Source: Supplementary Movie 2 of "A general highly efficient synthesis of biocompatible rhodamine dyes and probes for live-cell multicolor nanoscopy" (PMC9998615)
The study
The authors synthesise 4-carboxyrhodamine dyes covering the visible spectrum, attach them to small molecules that bind particular cell structures, and test the resulting probes in living cells and tissues.

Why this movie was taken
It is one of four four-colour time-lapse tests of the probes. Living HUVECs (human endothelial cells; no genetic tag or drug treatment is mentioned) were stained with four probes at once and filmed on an Abberior Facility Line microscope. There are five panels, left to right: colour merge; 4-700SiR-TPP, 100 nM (mitochondria; blue in merge); 4-642CP-PepA, 10 nM (lysosomes; orange); 4-DAllR-CTX, 10 nM (microtubules; grey); 4-505R-Hoechst, 100 nM (DNA in the nucleus; magenta). Merge colours are inferred by matching panels. There are 200 frames, about 3 s apart, with the printed clock running from 00:00 to 09:57 min. Scale bar 10 µm.

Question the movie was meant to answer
What does each of the four labelled structures do over about ten minutes, and how does the signal in each channel behave over that time?

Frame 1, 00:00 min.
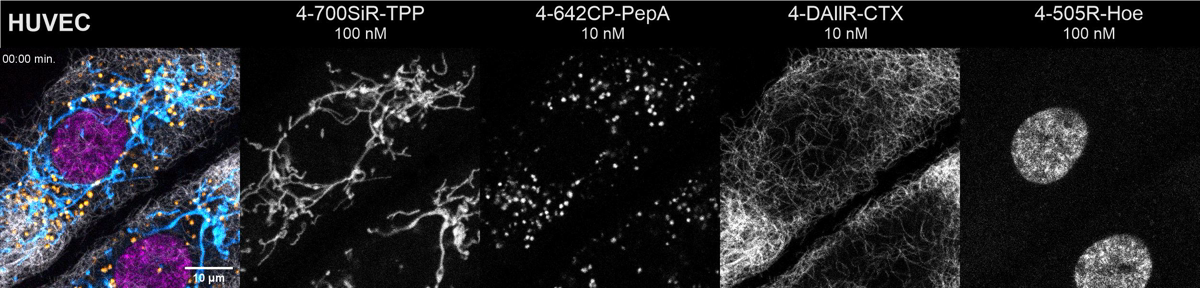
Two neighbouring endothelial cells are in interphase, each with an intact oval nucleus and an extended microtubule array, and a narrow unlabelled gap separates them. In such cells, kinesins and dynein carry lysosomes and mitochondria along microtubules, while mitochondria also divide and fuse. Each probe reports a different part: the TPP cation accumulates in mitochondria according to their negative membrane potential, pepstatin A binds cathepsin D in lysosomes, cabazitaxel (CTX) binds β-tubulin in assembled microtubules, and Hoechst binds the DNA minor groove.

The mitochondria form long, branched tubules that wrap the nucleus, and their strong TPP signal suggests they are polarised, with no widespread fragmentation. Lysosomes are discrete puncta gathered mainly on two opposite sides of the upper cell's nucleus, among the mitochondria. Curving microtubules fill the cytoplasm, pack densely toward one end of that cell, and overlie the nucleus as fine filaments, probably running above or below it. Mottled Hoechst signal indicates uneven chromatin packing, with no mitotic condensation.

The movie will test whether organelles keep moving and remodelling, and whether the labels persist. Taxanes can stabilise microtubules, so even 10 nM might dampen their dynamics. Fading could mean bleaching or, for TPP, depolarisation; one frame cannot tell.

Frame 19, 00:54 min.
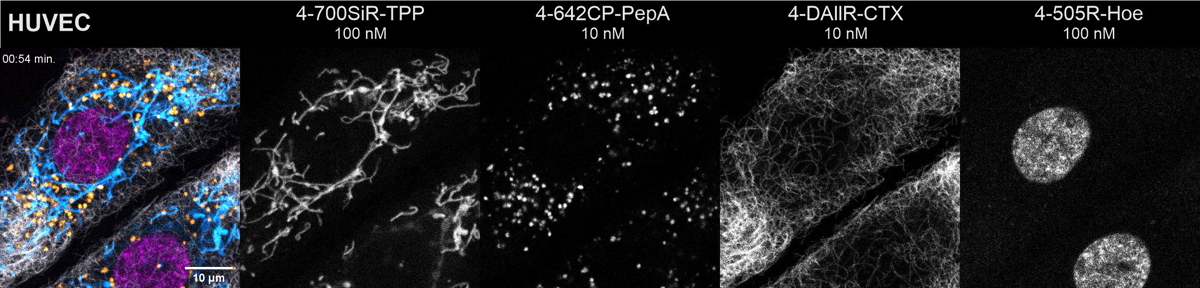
In the lower cell, a large branched mitochondrion has probably lost its membrane potential abruptly. Its thick trunk and long arm still hold TPP at 00:45, but by 00:54 most of that signal is gone and a faint haze fills the cytoplasm around the unlabelled nucleus, as expected if the cation leaks out of depolarised mitochondria. Connected mitochondria can share one potential, so the whole unit could fail together; nearby short mitochondria stay bright and are probably electrically separate. Fission or a focus shift alone would not readily explain the haze, and the upper cell's retained signal argues against general bleaching. Light stress on the dye-loaded membrane is a plausible trigger, but spontaneous depolarisation is also possible.

The upper cell's network persists while side branches near the gap shorten and bend. Lysosomes mostly shift locally, with two coming side by side near that nucleus. Fine microtubules rearrange within an intact array, and both nuclei are unchanged.

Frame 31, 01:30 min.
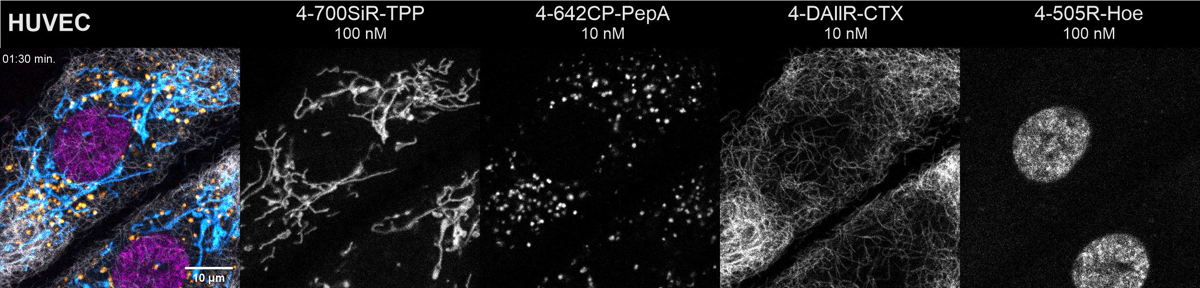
The lower cell's depolarised mitochondrion probably regains its membrane potential, making the earlier collapse transient. It takes up a little TPP at 01:00, empties again by 01:03, then refills steadily from 01:09 until arm and trunk are bright at 01:30 and the haze has cleared. Dye returning from cytosol to matrix fits proton pumping restoring the potential, and recovery in a recognisable shape argues against rupture. In myotubes loaded with a similar cation, light triggers such reversible losses and cyclosporin A suppresses them, pointing to permeability-transition-pore opening (PMC4244163); this movie does not test that.

In the upper cell, a bridge about 5 µm long beside the nucleus dims along its whole length between 01:06 and 01:15, as does a stub hanging below it, while the junction between them stays bright. By 01:30 a faint thread lies on the same course. Simple fission would leave bright ends, so a stretch may have depolarised; it may also have slipped out of focus, since the Hoechst and microtubule signals step down slightly at 01:12. From the lower side, a thin tubule extends toward the cell edge, suggesting kinesin-driven pulling along a microtubule. A lysosome settles beside a short mitochondrion nearby, perhaps in contact.

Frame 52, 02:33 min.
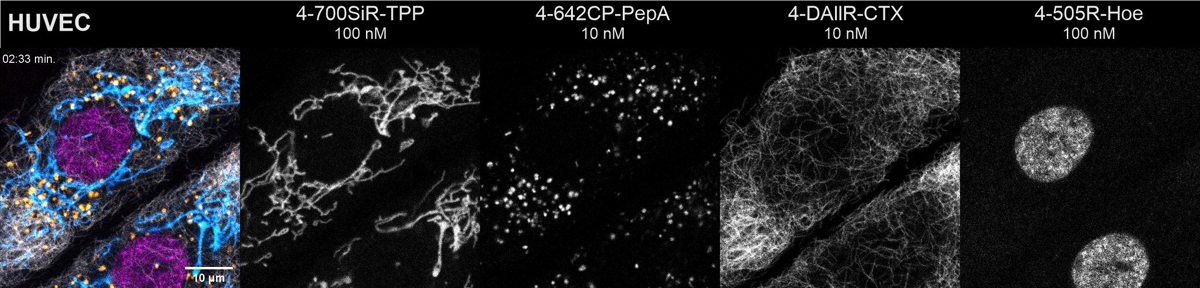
The upper cell's bridge beside the nucleus regains its TPP, but its link to the upper trunk has been lost. The faint thread brightens along its whole former course between about 01:30 and 01:54, with no tip advancing along it, so the tubule was probably refilled or brought back into focus and not regrown by motors. Its upper end rounds into a small bulb by about 02:00 and stops just short of the trunk. A dark gap remains at 02:33, so fission at that end is likely, which in other cells Drp1 drives.

Nearby, the short mitochondrion beside the lysosome bends into a hook by 01:42 and has curled into a compact ring by 02:00, while the lysosome stays close. It keeps its TPP signal, so curling here does not mean lost potential. The thin tubule toward the cell edge lengthens by about 02:00 and persists.

The lower cell's recovered mitochondrion stays bright, so its restored potential holds for at least another minute. From near a short mitochondrion beside it, a very fine straight tubule about 8 µm long runs toward the gap by 02:00, probably drawn out along a microtubule. Lysosomes mostly jostle locally, filaments rearrange within a persistent array, and neither nucleus changes.

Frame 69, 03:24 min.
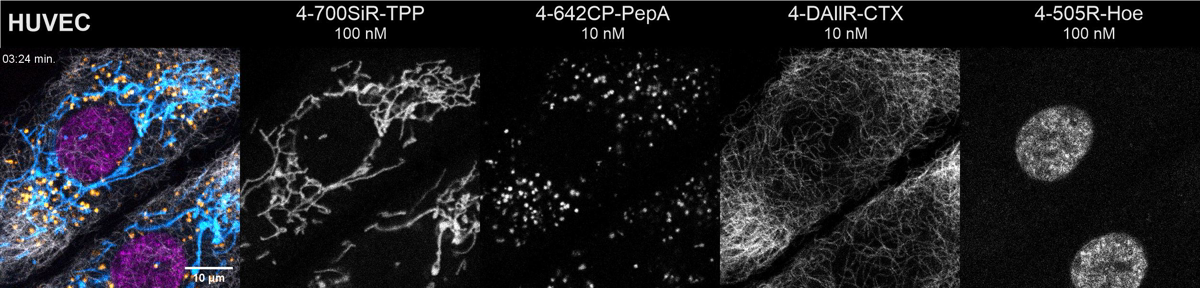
The upper cell's severed tubule beside the nucleus touches the upper trunk again, but only briefly. Its bulbed end draws out a narrow point that meets the trunk at about 02:42, and the TPP-labelled path looks continuous until about 03:00. By 03:09 a narrow gap has reopened and it is still there at 03:24. Some 20 s of contact fits docking, or the fusion quickly followed by fission seen in other cells (PMC3359327); matrix mixing is not tested, so neither is shown. A thickening stands out at the tubule's lower junction around 03:00–03:15.

Nearby, the short mitochondrion makes an even shorter contact: it pushes out a thin process at 02:36, reaches the edge-ward tubule at 02:39 and lets go by 02:42. The tip of that tubule then bends back toward it, so motors are probably steering both.

In the lower cell, a short mitochondrion between the nucleus and the gap bends into a hook by about 03:06 but stays polarised. The larger recovered unit still holds TPP, with no second collapse.

Lysosomes stay clustered below the upper nucleus and mostly shift locally, perhaps confined by the surrounding mitochondria and microtubules. Filaments rearrange within a persistent array, and both nuclei remain unchanged.

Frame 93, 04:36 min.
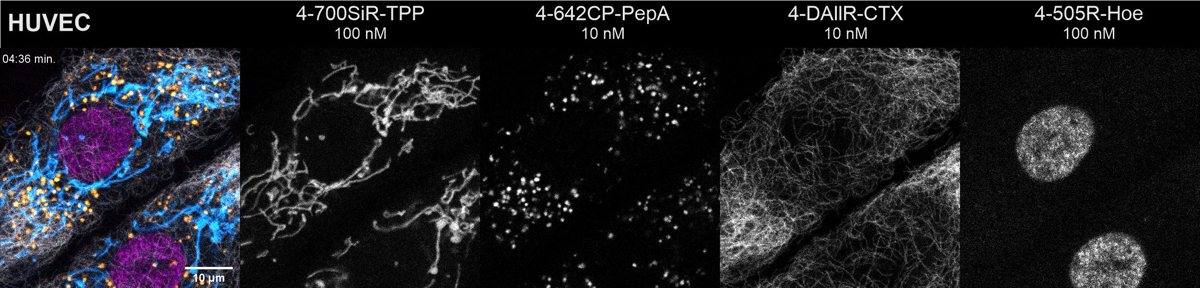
The upper cell passes a piece of mitochondrion from one organelle to another. The tip of the thin edge-ward tubule swells and separates by 03:39, probably by fission; the small fragment drifts toward the short mitochondrion near the gap and is attached to it by 04:00. At 04:09 a fine thread briefly links the shortened tubule to that mitochondrion and is gone at 04:12. At 04:30 another fine process reaches toward it from the upper trunk. All pieces keep their TPP, so separation costs none its potential, but attachment cannot be told from close overlap without a matrix marker. Such exchange would let separate mitochondria share contents.

Beside the nucleus, the bulbed tubule stays parted from the trunk apart from a thin connection at about 03:48–03:51. On the nucleus's opposite side, forked branches withdraw into fewer stems.

The lower cell's recovered mitochondrion stays polarised while its thick trunk loosens and its arm slims. Most lysosomes still jostle locally, but one beyond the upper nucleus runs about 3.6 µm in nearly a straight line between 04:06 and 04:21, as expected of motor transport along a microtubule. The microtubule array and nuclei hold steady.

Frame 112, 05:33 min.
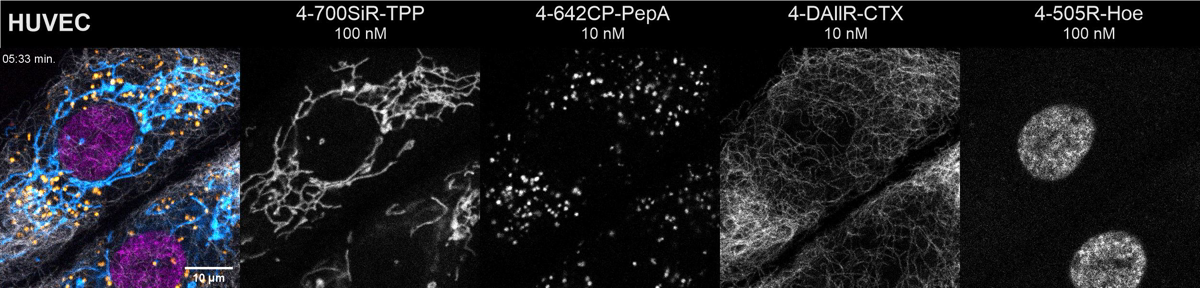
The lower cell's large mitochondrion probably loses its membrane potential a second time. Its arm, thick trunk and the long tubule beside the nucleus hold TPP through 05:27, but by 05:33 most of that signal is gone and a haze again spreads around and over the lower nucleus, as expected of cation released from the matrix. Loss within about 6 s, with no gradual fade beforehand, fits connected branches failing as one electrical unit. A few slender mitochondria among them stay bright, so they are probably electrically separate. Repetition in the same unit suggests a local weakness, perhaps aggravated by light and dye; transient permeability-transition-pore opening remains possible but untested.

The upper cell's mitochondria stay polarised and no haze appears there, arguing against general bleaching. Its short mitochondrion keeps making brief contacts: a fine process from the upper trunk reaches it at 04:42 and has withdrawn by 05:00, and at 05:09 it joins the thin edge-ward tubule end to end, parting again by 05:12. The bulbed tubule stays close to the trunk without a lasting rejoining. Most lysosomes jostle locally, though one near the gap travels about 3 µm between 05:00 and 05:18, and the microtubule array and nuclei remain intact.

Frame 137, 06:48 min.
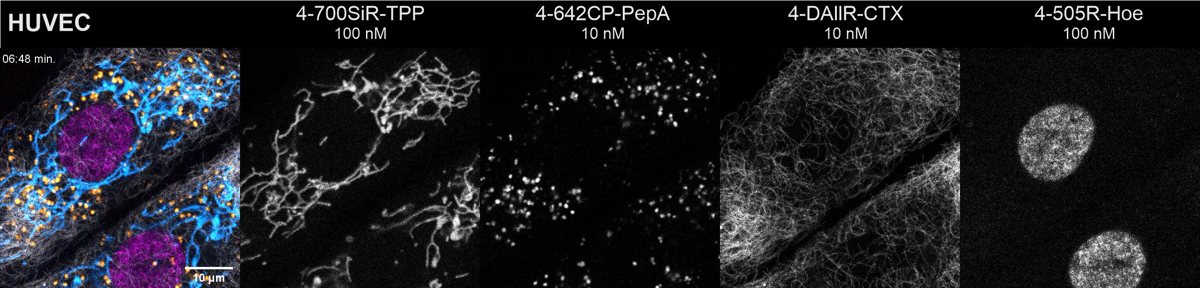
The lower cell's large mitochondrion probably regains its membrane potential again, so the second collapse is also reversible. TPP haze persists around the nucleus while the arm and trunk stay nearly unlabelled to about 06:30; faint branches show by 06:36, and by 06:48 arm and trunk are clearly labelled, though still filling, and the haze has thinned. The arm and trunk return to a similar layout, suggesting they stayed in place, merely emptied of dye, but the tubule beside the nucleus returns with a forked end, so it probably reshaped while unlabelled. This outage lasts roughly a minute, longer than the first, perhaps because repeated light stress slows recovery, though two events cannot establish a trend.

In the upper cell, the compact short mitochondrion near the gap straightens into a rod by 05:45, then shortens and reshapes while staying polarised, so its earlier curling was reversible. A small mitochondrion overlying the nucleus changes from a dot to a short rod by about 06:15, probably by tilting into the focal plane or elongating. The broken path beside the nucleus shows no clear lasting rejoining. Lysosomes jostle locally; the microtubule array and nuclei hold.

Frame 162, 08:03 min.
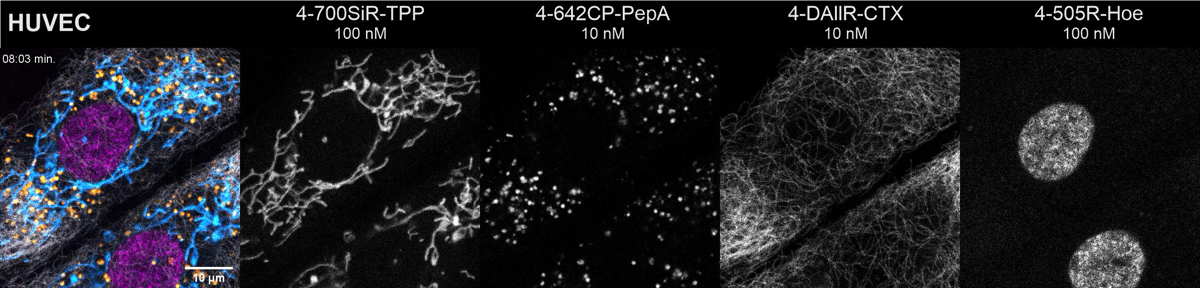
The lower cell's large mitochondrion holds its regained membrane potential: its long arm keeps TPP and is still bright at 08:03, without the cytoplasmic haze that marked both collapses. Beside that cell's nucleus lies a round, weakly labelled mitochondrion, about 1.5 µm across, probably swollen or curled and poorly polarised. From about 07:51 a slender, brighter mitochondrion curls around it, so the pair looks larger and ring-like by 08:03 although the round one hardly grows.

In the upper cell, the small mitochondrion overlying the nucleus stays a rod until about 07:12, shortens by 07:24 and is a compact dot from 07:39. Reversal of its earlier dot-to-rod change fits tilting out of the focal plane or contraction better than steady growth. Below that nucleus, the network sends a short new branch toward the gap, clear by 07:51 and still present at 08:03, and the upper trunk's side sends a straight tubule down alongside the broken path over the same period; motors probably pull both along microtubules. The tubule along the nuclear edge again approaches the upper trunk without a clearly resolved fusion.

Lysosomes jostle locally; the microtubule array and nuclei hold.

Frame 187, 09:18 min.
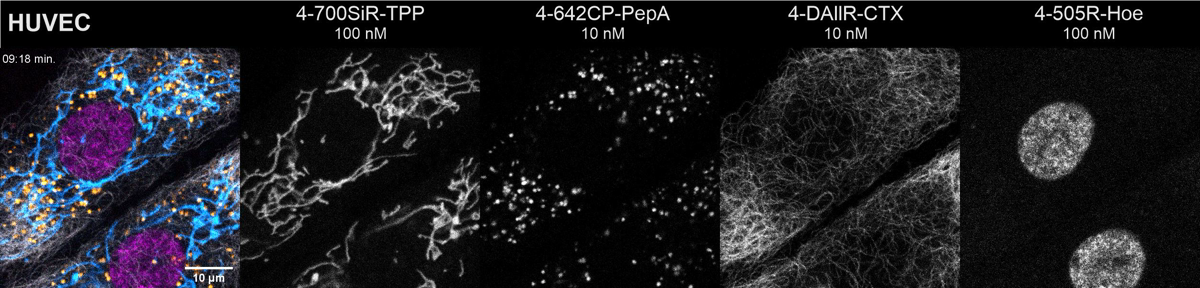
The upper cell's network sends out a very fine mitochondrial tubule from beside the nucleus into the clearer cytoplasm near the gap. A stub shows by 08:51, its tip advances about 6 µm by 09:03, and only slightly more by 09:18. That burst, about 0.5 µm/s, fits the dynamic tubulation that KIF5B drives along microtubules in other cells (PMC7478960); its faint TPP probably reflects thinness rather than weak polarisation. The older side branches below it stay short, while the straight tubule from the upper trunk has lengthened.

In the lower cell, a neighbouring rod shoots up beside the round mitochondrion at 08:09, apparently joining the slender one curled round it, and extends past it as a long, curved tubule by about 08:42. The round one stays as a dim body at its side, so it has not unrolled and may still be a swollen, poorly polarised mitochondrion. A hooked mitochondrion near the gap straightens by 08:15 with a lysosome still at its tip, while the large unit stays polarised.

The mitochondrion overlying the upper nucleus remains small but visible. Near the gap, a microtubule curls into a loop, so filaments still bend despite taxane labelling. Lysosomes jostle locally; nuclei are unchanged.

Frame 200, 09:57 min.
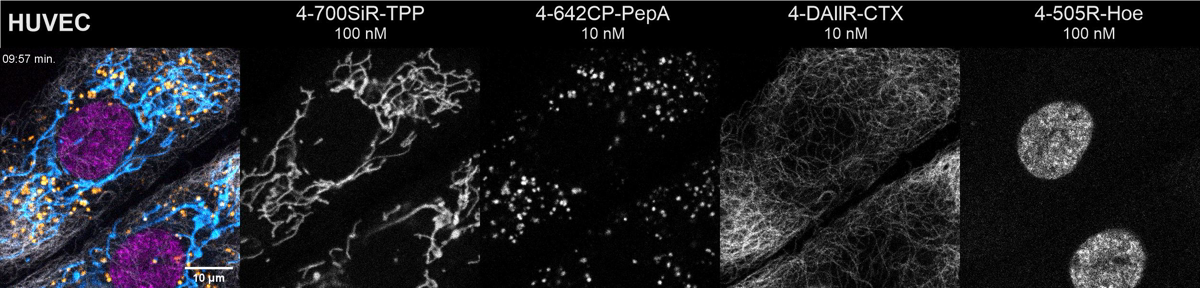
The upper cell's fine tubule finds a partner. Its tip turns from the gap toward the short mitochondrion, meets it by about 09:39 and remains against it to the last frame, while the shaft bends to follow. TPP stays clear in both, so two polarised mitochondria are now linked or touching; in other cells such thin tubules can fuse and share contents (PMC7478960), but about 20 s of contact without a matrix marker cannot show fusion. The small mitochondrion overlying that nucleus lengthens to a short rod by 09:57.

In the lower cell, the curved tubule beside the nucleus gains a bead-like thickening by 09:30, close to where the round mitochondrion lay, perhaps overlap with it or local gathering of matrix; no division is seen. The large unit keeps its TPP and its trunk goes on reshaping.

Lysosomes still jostle locally, and the looped microtubule near the gap persists. All four labels remain readable, but not equally: mean TPP, PepA and Hoechst signals end near their starting levels, while the microtubule signal is about 17% lower, mainly in the dense bundles. Bleaching, probe loss, loosening bundles or a focus change could each contribute. The most striking physiological change is one mitochondrial unit's two reversible losses of TPP, which light or dye stress may have promoted.

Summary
Two interphase endothelial cells keep microtubule arrays in which mitochondria and lysosomes move; in other cells, kinesins and dynein drive this transport. TPP uptake reports mitochondrial membrane potential as well as shape. In the upper cell, a 5 µm bridge beside the nucleus dims along its length at 01:06–01:15 and reappears in place from about 01:30, now parted from the upper trunk. Its end touches the trunk for about 20 s from 02:42 and only fleetingly later. A short mitochondrion nearby makes repeated contacts and by 04:00 gains a fragment shed by a neighbouring tubule. A fine tubule shoots toward the gap at 08:51–09:03, then turns and meets that mitochondrion by 09:39. In the lower cell, a large branched mitochondrion abruptly loses TPP into a cytoplasmic haze by 00:54 and recovers by 01:30. It loses TPP again by 05:33 and is largely refilled by 06:48, probably through two reversible depolarisations, while nearby mitochondria stay bright. Lysosomes mostly jostle within clusters, microtubules bend and rearrange, and both nuclei stay intact with mottled interphase chromatin.

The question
The movie answers this clearly for visible behaviour, and partly for signal stability and mechanism. Mitochondria extend, retract, curl, divide and touch (02:42, 04:00, 05:09, 09:39). Lysosomes typically move only about 0.3 µm net in 30 s, with occasional straight runs of 3 µm or more (04:06–04:21, 05:00–05:18). Microtubules rearrange within a persistent array; the nuclei shift about 1.5 µm in different directions without dividing. From 00:00 to 09:57, mean TPP, PepA and Hoechst signals end near their starting levels, Hoechst after two small downward steps and a recovery. Mean microtubule signal falls about 17%, mostly in the dense bundles, so bleaching, probe loss, array loosening and focus cannot be separated. Large, reversible TPP loss affects one lower-cell unit twice; bleaching cannot explain a signal that returns. The upper bridge may be a third, smaller case, but defocus is possible there. Without unlabelled or low-light controls, the movie cannot show that the probes leave physiology undisturbed.

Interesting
First, one mitochondrial unit empties of TPP twice while neighbours keep theirs. This fits an electrically coupled network with a local weakness. In myotubes, light on a similar cation causes reversible losses that cyclosporin A suppresses, implicating the permeability-transition pore (PMC4244163). No comparably broad, synchronous collapse was found in two of the paper's fibroblast movies using the same TPP dose, but cell type and imaging settings differ. I am fairly confident of reversible depolarisation, but not of its cause. Varying light and dye dose, adding cyclosporin A and imaging a matrix-targeted protein with TPP would test this.

Second, the upper cell's mitochondria meet and part within seconds, and a shed fragment ends up on another mitochondrion. Brief fusion followed by fission, common in other cells (PMC3359327), or mere docking would both fit; I cannot choose. Photoactivated matrix GFP would show whether contents mix, and Drp1 or mitofusin depletion would test the machinery.

Third, a fine tubule advances about 6 µm within 12 s and then turns onto another mitochondrion. KIF5B-driven tubulation is known elsewhere (PMC7478960), so motor pulling is likely but unproven here. Faster imaging with microtubules in the same plane, KIF5B depletion and nocodazole would test it.

